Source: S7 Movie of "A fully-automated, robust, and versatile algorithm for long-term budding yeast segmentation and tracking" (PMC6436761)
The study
The authors present software that finds the outline of each budding yeast cell in time-lapse images and tracks it over time without a segmentation dye. It starts from the last time point and works backwards. They test it on several cell types, treatments and imaging conditions.

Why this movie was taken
It is one of a series of test cases with different doses of mating pheromone (α-factor). The cells are a cln1 cln2 cln3 mutant (strain JS264-6c, also bar1) whose only G1 cyclin is CLN2 under the MET3 promoter, which methionine represses. They grew in SCD medium for 1 h, then in SCD with 12 nM α-factor and 10X methionine for 5.5 h, in a microfluidic chamber at 25°C. Phase contrast, 63X objective, one image every 1.5 min; the clock is printed in minutes. Right: phase image alone. Left: the same image with the software's outlines, a different colour for each cell; the colours are not fluorescence. No scale bar is visible in the frames supplied.

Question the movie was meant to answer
What do the cells do before and after the medium switch at about 60 min, and how well do the drawn outlines follow each cell over time?

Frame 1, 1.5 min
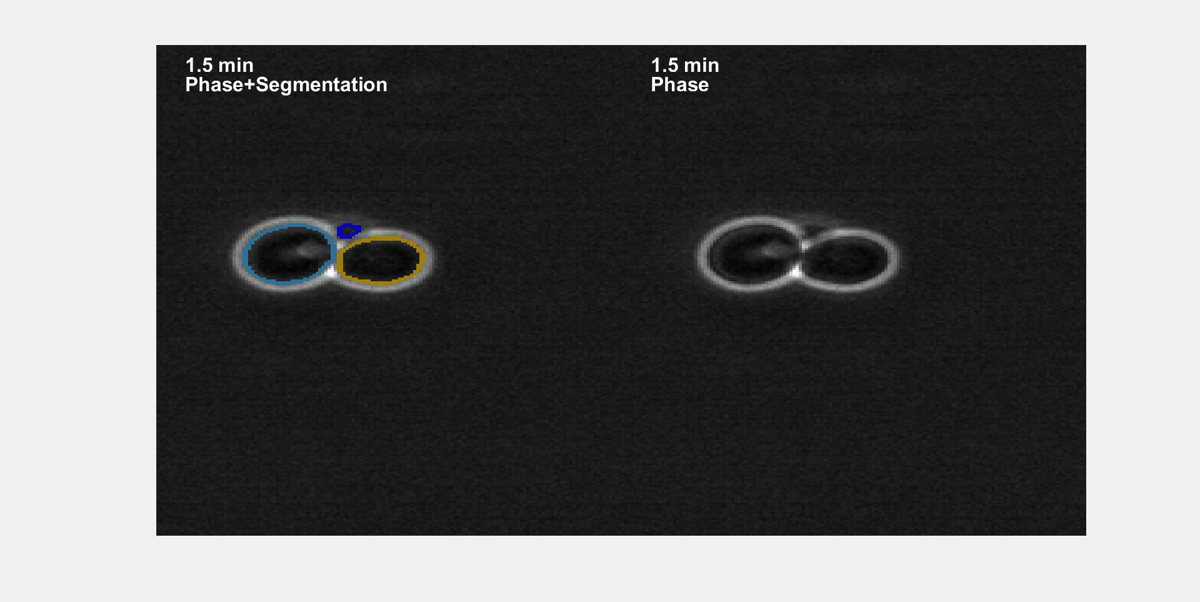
These are budding yeast that can pass Start, the commitment to a new division cycle, only when the MET3 promoter supplies CLN2, their sole G1 cyclin. In SCD, before the extra methionine is added, Cln2 binds the kinase Cdc28 (Cdk1), which turns on the G1/S genes and directs actin and secretion to a bud site. At about 60 min, methionine will shut off CLN2, which in other work blocks such cells before Start (PMC2797597), while α-factor activates the receptor Ste2 and its MAP kinase pathway. In other work, that pathway arrests cells in G1 through Far1 and redirects growth toward a mating projection. Without the Bar1 protease the cells cannot degrade the pheromone, so the 12 nM dose should hold. The switch therefore asks whether cells already past Start finish dividing, and how they grow once they cannot re-enter the cycle.

Now, an hour before the switch, CLN2 should be on. Two smooth, oval cells touch end to end, probably a mother and daughter, though one frame cannot show whether they have separated. The larger has paler internal structure, possibly around its vacuole. A tiny third outline sits over a faint body in the cleft between them, plausibly a new bud traced back from later frames; its parent is unclear. The two large outlines run just inside the bright phase halo, with no projection on either cell.

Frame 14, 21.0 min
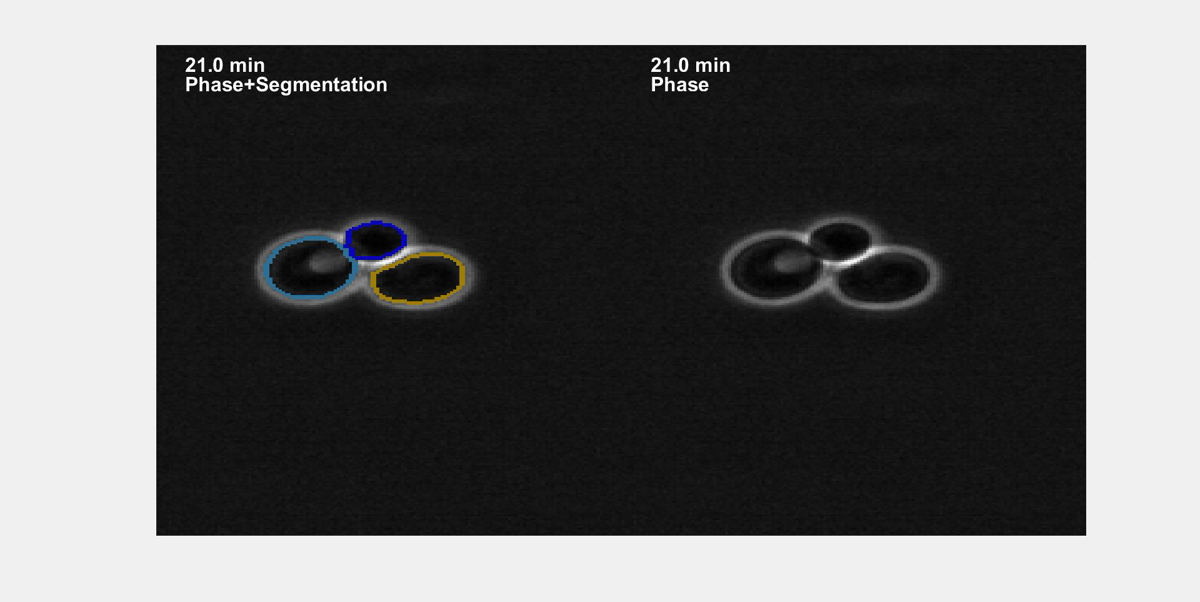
The larger cell has passed Start and is putting its growth into a bud. The tiny body in the cleft enlarges steadily into a smooth oval about two-thirds as long as the larger cell, which itself barely changes size. That fits actin cables carrying secretory vesicles into the bud, although phase contrast cannot show them.

The parent, unclear earlier, is most likely the larger cell. The bud stays joined to it without a bright gap, while a bright seam opens between the bud and the smaller cell from about 15 min. The smaller cell swings away as the bud widens, so the two older cells have probably already finished dividing. It enlarges slightly at most and shows no bud. Budding beside the old contact fits the axial pattern of haploid yeast.

The third outline follows the bud throughout, but the bud first looked faint, probably out of focus, so its early outline may be too small and exaggerate its growth.

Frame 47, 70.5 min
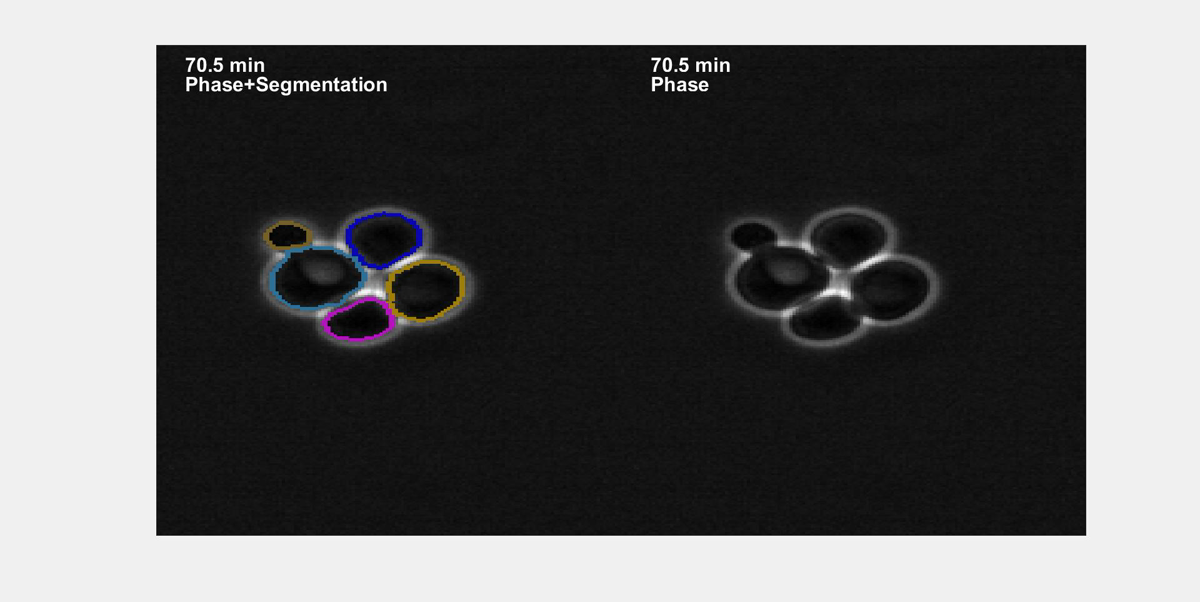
Both older cells pass Start again before the switch, as expected with MET3 supplying CLN2. A second bud appears in the opposite cleft by 28.5 min and grows to a broad oval. It belongs most likely to the smaller cell, because its junction there stays dark while a bright seam separates it from the larger cell.

By about 54 min the larger cell raises another bud, so it has almost certainly finished dividing from its first, now nearly as large as the smaller cell and itself unbudded. The first bud was already faintly visible at 1.5 min, so the two buds are at least about 50 min apart, which is quick at 25°C if the first had only just emerged and would suggest a short G1. The new bud arises well away from the first, which weakens my axial reading.

This bud keeps growing after the switch, consistent with commitment before Cln2 was lost. Ten minutes in, no cell shows a projection.

The larger cell's outline bulges at the nascent bud from about 51 to 54 min; by 55.5 min the bud has its own.

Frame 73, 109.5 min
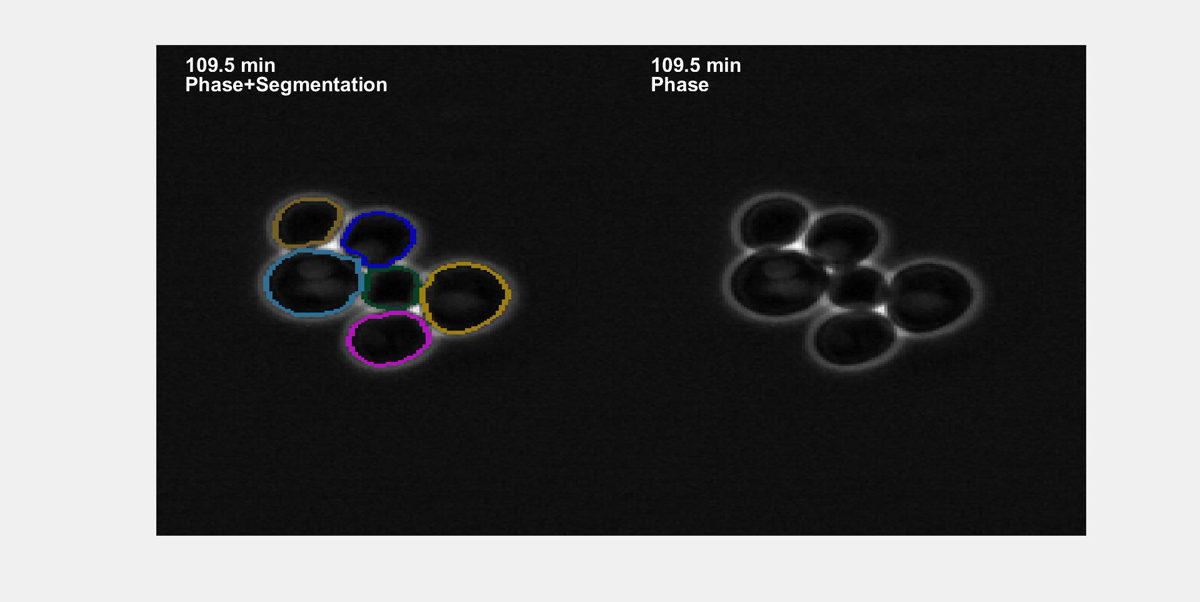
The cells are finishing cycles they started before CLN2 was shut off. The larger cell's second bud swells quickly until about 90 min, then slows. Between 103.5 and 109.5 min it swings abruptly against its mother toward the neighbouring cell, which suggests that the septum has been cut, although septation itself is not visible.

A new bud is distinct in the central cleft by 76.5 min. Its parent was probably committed before the switch or used leftover Cln2, because Start comes some minutes before a bud shows. The parent is most likely the first-born daughter, whose tapered end meets the bud and which hardly enlarges. The smaller original cell instead swells all over, as a cell in G1 would, and has probably divided from its own bud.

Hemmed in by four neighbours, the new bud becomes squarish and probably pushes two of them outward. About 50 min into pheromone, no projection is evident. The bud keeps its own outline, but the boundaries become jagged where cells press together.

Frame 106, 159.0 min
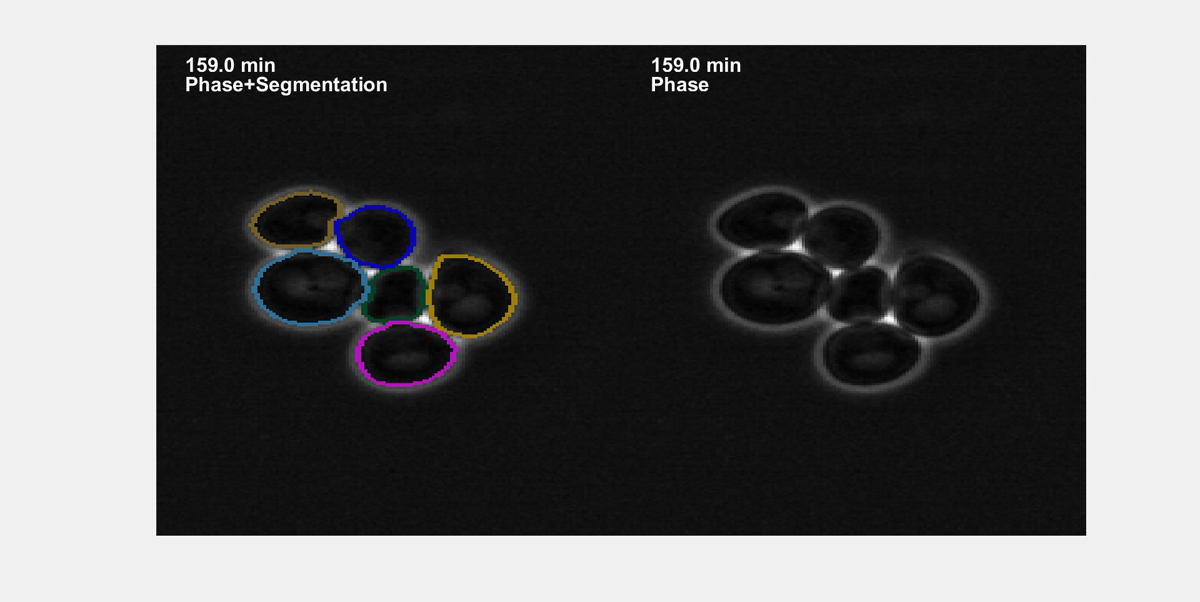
Entry into new division cycles appears to have stopped while growth continues: about 100 min after the switch the colony still has six cells, with no new bud since the central one. This is what loss of Cln2 predicts, with pheromone signalling through Far1 adding to the block, so this experiment cannot separate the two. Every one of the cells gains area over these 50 min, roughly a fifth to two-fifths.

Growth is also changing shape. The larger cell's second daughter lengthens by about a quarter with little widening, and its free end tapers from about 126 min. This could be an early polarised pheromone response, with Cdc42 focusing secretion at that end, but it is not a distinct projection. The smaller original cell widens and gains a blunt corner beside the central cell by 159 min, perhaps from pressing neighbours or an early projection. Its daughter, which gains most in proportion, and the larger cell enlarge more evenly.

The first-born daughter loses its tapered end and rounds up, consistent with separation from the central bud. The central cell adds the least in absolute terms but about a third in proportion, and remains squarish. Outlines follow the cells, but the contact between the two upper daughters becomes angular.

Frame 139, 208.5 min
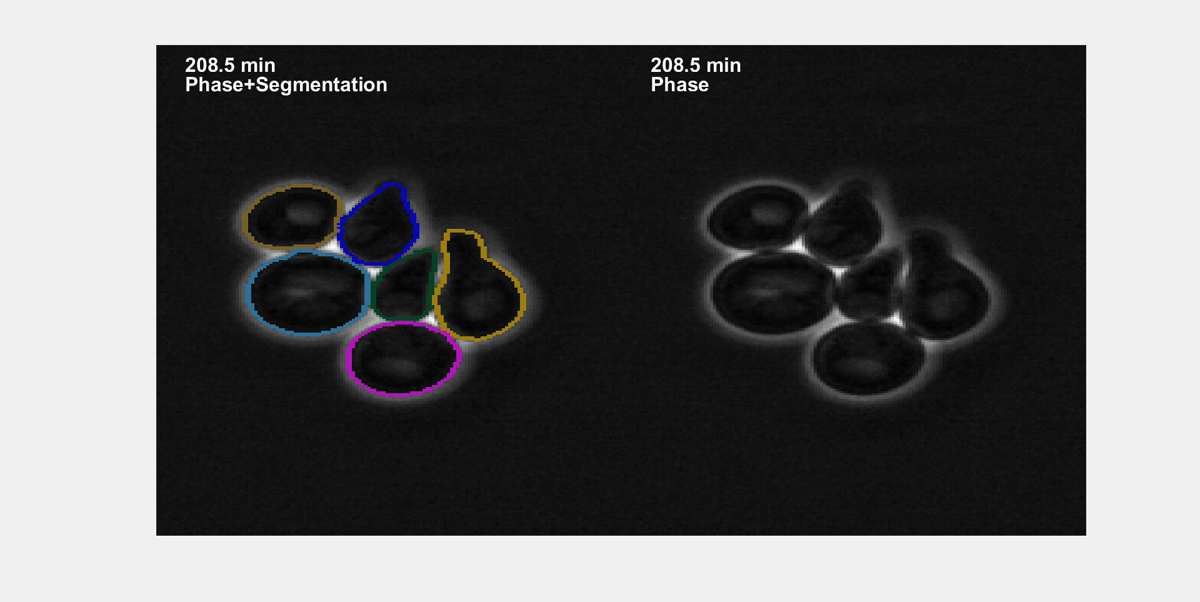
Three cells are now building mating projections, probably because pheromone-activated Cdc42 concentrates actin-guided secretion at one patch of cortex. The smaller original cell leads: a faint, out-of-focus nub rises beyond its corner by about 165 min, the corner is a point by 175.5 min and, between 192 and 208.5 min, it becomes a blunt, broad-based lobe. This supports the early-projection reading of that corner. The lobe lacks a bud's narrow neck. The first-born daughter follows, turning conical by 199.5 min and sharper by 208.5 min, while the central cell extends a taper between these two, partly shaped by crowding.

The larger cell and the smaller cell's daughter only enlarge as ovals, by about a quarter and a third. The larger cell's second daughter regains a rounded free end, so I no longer read its earlier taper as a first polarised response. The delay and variability may reflect an intermediate dose. No new cell appears, so the Start block holds.

The leading projection is out of focus at first, so its outline misses the early nub or shows it only as a spur, stays ragged until about 192 min, then follows it more smoothly, although the dim tips remain hard to place.

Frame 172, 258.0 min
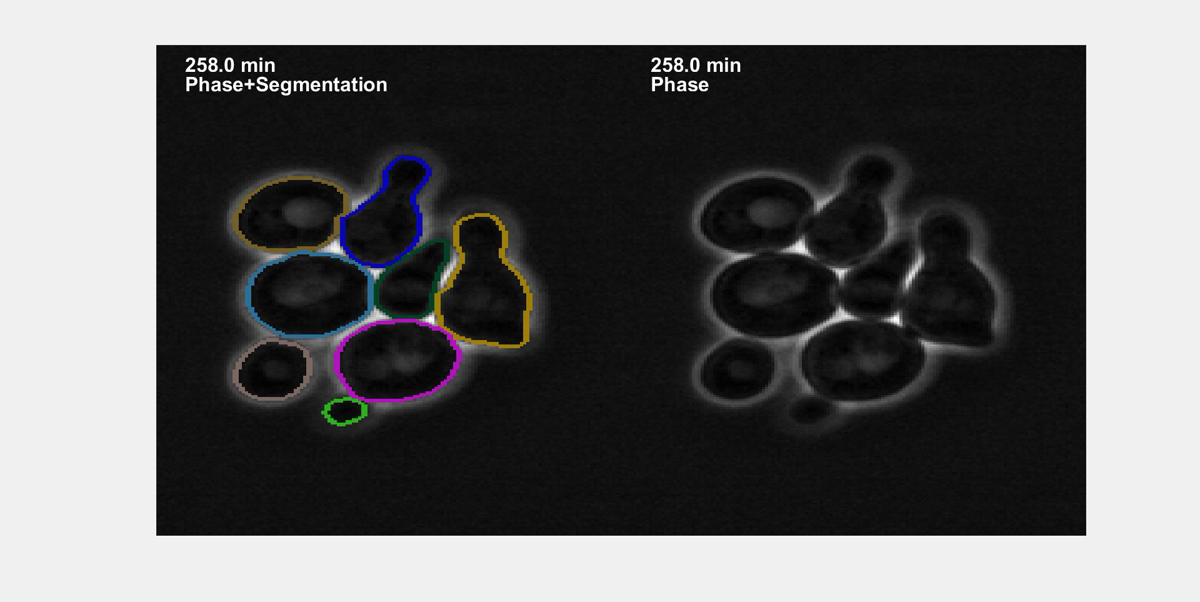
The Start block is failing in the two largest oval cells, which had only swollen. By 232.5 min, nearly three hours after the switch, the larger cell has a new bud on its free flank. The bud grows in place into a rounded body more than half its parent's length. A second bud appears on the smaller cell's daughter by 250.5 min and is still small. Residual MET3-driven Cln2 may rise as cells enlarge and overcome a weak pheromone arrest. Cln-independent Start is another possibility. Size alone does not decide it, because the smaller original cell covers as much area as the second cell to bud, yet has a projection and no bud.

The other responders stay polarised. The first-born daughter extends its projection into a waisted knob, so budding from the tip cannot be excluded. The smaller original cell's first lobe rounds up above a waist by about 222 min and then lengthens little, while a corner sharpens at its opposite end from about 246 min, probably a second projection as Cdc42 relocates. The central cell's taper lengthens modestly.

Both buds get their own outlines, but dim edges make their early size uncertain, and the knob was initially traced too narrowly.

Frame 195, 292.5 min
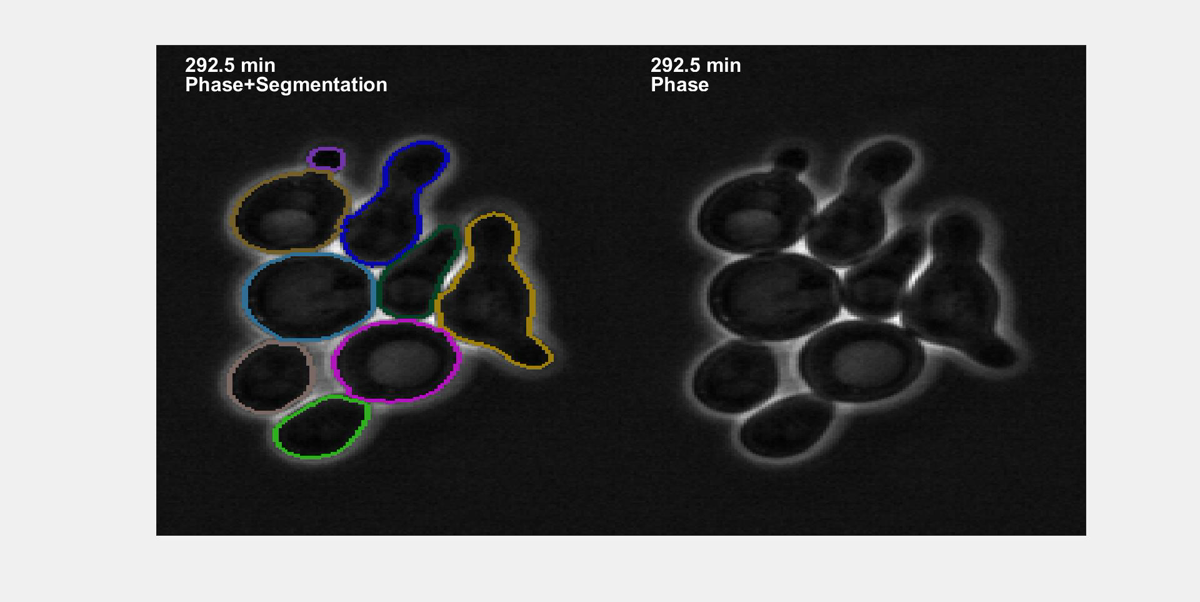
The Start block now fails in a third cell, while the projecting cells keep growing at their tips. The larger cell's second daughter bulges by about 276 min and carries a small, necked bud by 286.5 min. All three oval cells have now budded, so escape goes with weak polarisation. Low Far1 activity or growth-accumulated Cln2 could explain this; the movie cannot distinguish them.

The bud on the smaller cell's daughter reaches about three-quarters of its parent's length, fastest before about 280 min. The larger cell's bud grows more modestly.

The smaller original cell extends its sharp corner into a narrow second projection while its first lobe stalls, supporting my guess that Cdc42 and secretion have shifted to a new site. The first-born daughter's knob lengthens and widens beyond its waist, making a tip bud more plausible but not certain. The central cell keeps extending its taper along the gap beside the first lobe, lengthening overall by about a sixth, so its polarity site stays active.

Outlines follow the projections, but the newest bud is first merged with its parent, then traced too small.

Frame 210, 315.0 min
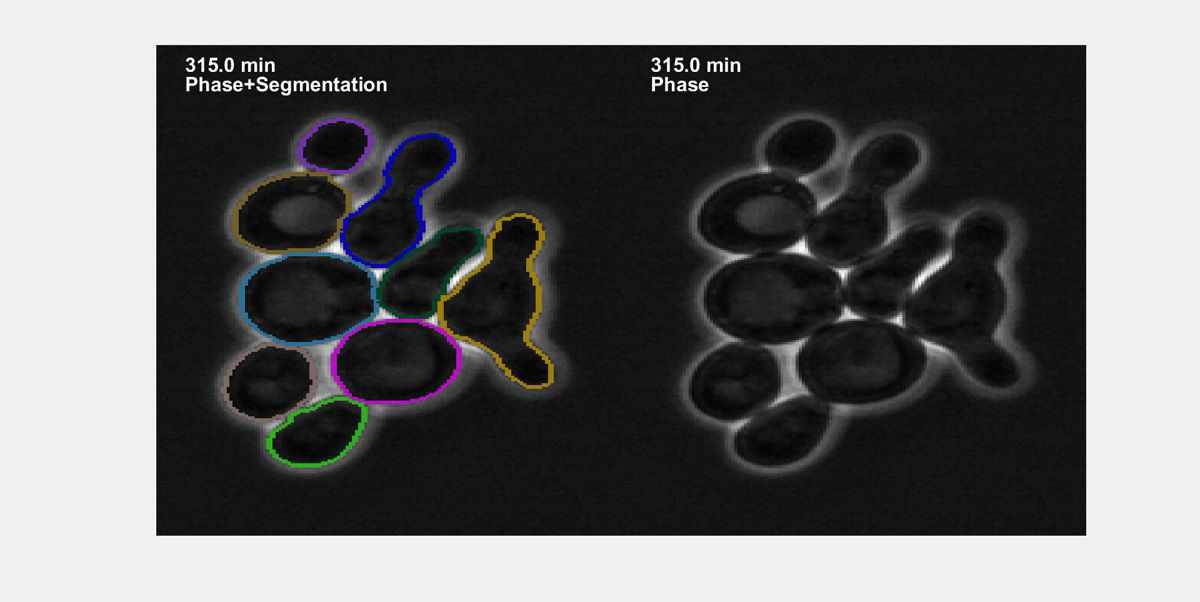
The third escaping cell is committed to its division cycle and sends almost all its growth into its bud. The bud on the larger cell's second daughter roughly doubles in diameter in 22 min, to about 60% of its parent's length, while the parent barely enlarges. The two older buds grow only slightly, and no fourth cell buds.

The cells that formed projections stay polarised but differ. The central cell continues to grow at its tip, slightly faster than before, and its taper becomes a longer, blunt, curved projection. Its neighbour, the smaller original cell, turns as their bright gap widens, probably pushed by this growth. That cell's second projection lengthens and thickens, while its first lobe mostly just shifts. The first-born daughter's knob lengthens only slightly, at about half its earlier rate; compared with the fast new bud, this weakens my tip-bud reading and favours a slowly extending projection.

The new bud's outline, initially small, fits well by 315 min but leaves out its neck; the central cell's dim tip remains less certain.

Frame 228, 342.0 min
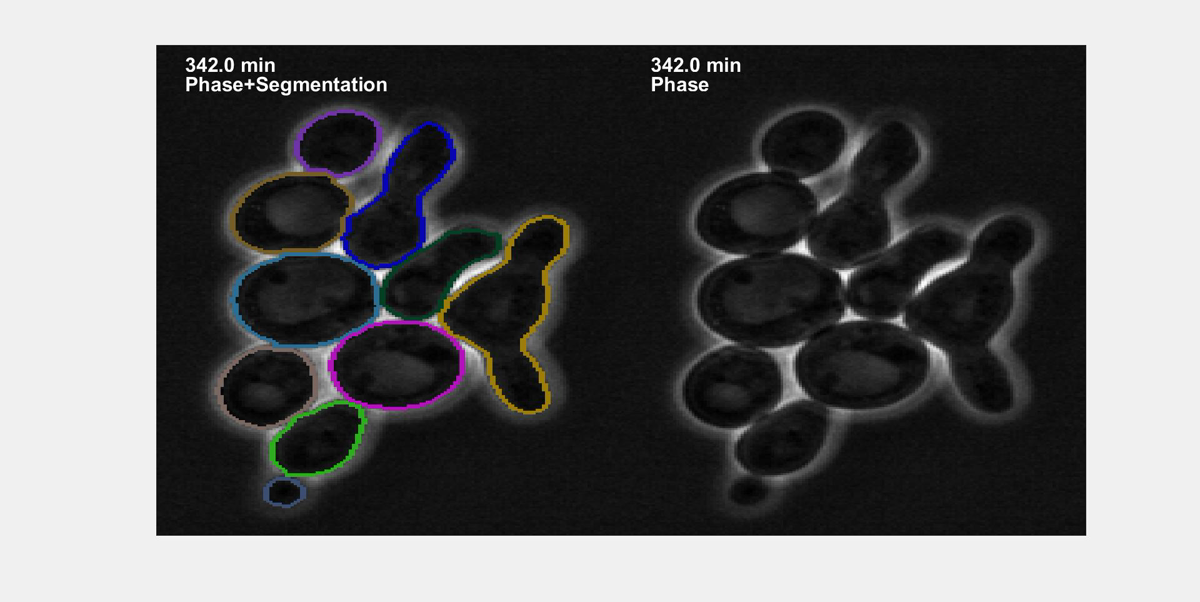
A cell born after the switch has itself passed Start. The bud on the smaller cell's daughter starts a bud of its own, a faint nub at its free end by 328.5 min that enlarges into a rounded, necked body by 342 min. It has therefore probably divided from its parent, although septation is not visible. It is much smaller than the earlier escapees, which weakens the idea that large size is needed to accumulate Cln2. Escape may instead run in the lineage, perhaps through inherited Cln2 or low Far1 activity.

The bud on the larger cell's second daughter still grows, but more slowly than before. The smaller original cell keeps lengthening and thickening its second projection and turns its first lobe outward, probably pushed as the central cell's curved tip extends beside it. The first-born daughter's knob lengthens a little further, still slowly.

The new nub has no outline at first, then gets its own by 333 min, initially too small.

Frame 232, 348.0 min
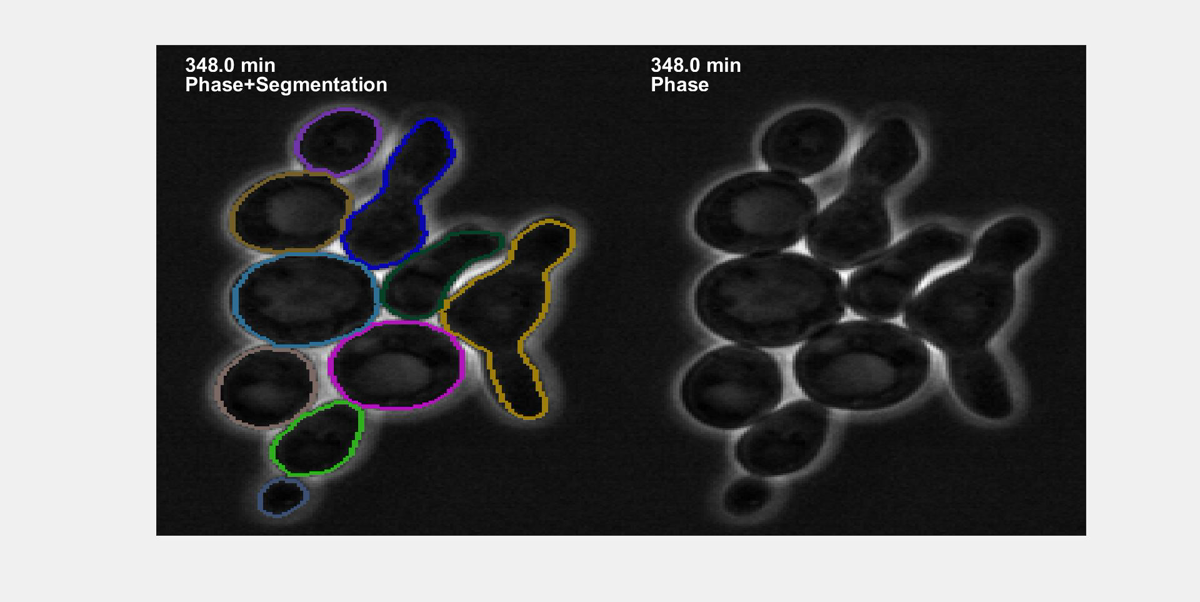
The newest escapee, the post-switch-born cell that budded by 328.5 min, keeps putting its growth into its bud while barely enlarging itself. The bud gains roughly a fifth in diameter in six minutes, although its early outline was too small and may exaggerate this. Sustained growth at a necked site supports real commitment past Start rather than a brief bulge, probably with actin cables still directing secretion into the bud.

The smaller original cell advances the tip of its second projection slightly, while its first lobe swings a little farther out. The two ends shift together as if the whole cell were pivoting, consistent with pushing by the central cell, whose curved tip barely advances. The other buds and the first-born daughter's knob change little, and no further cell buds.

At 348 min, the second projection's outline pinches inward although the phase image shows no comparable narrowing, so this is a tracing error rather than thinning.

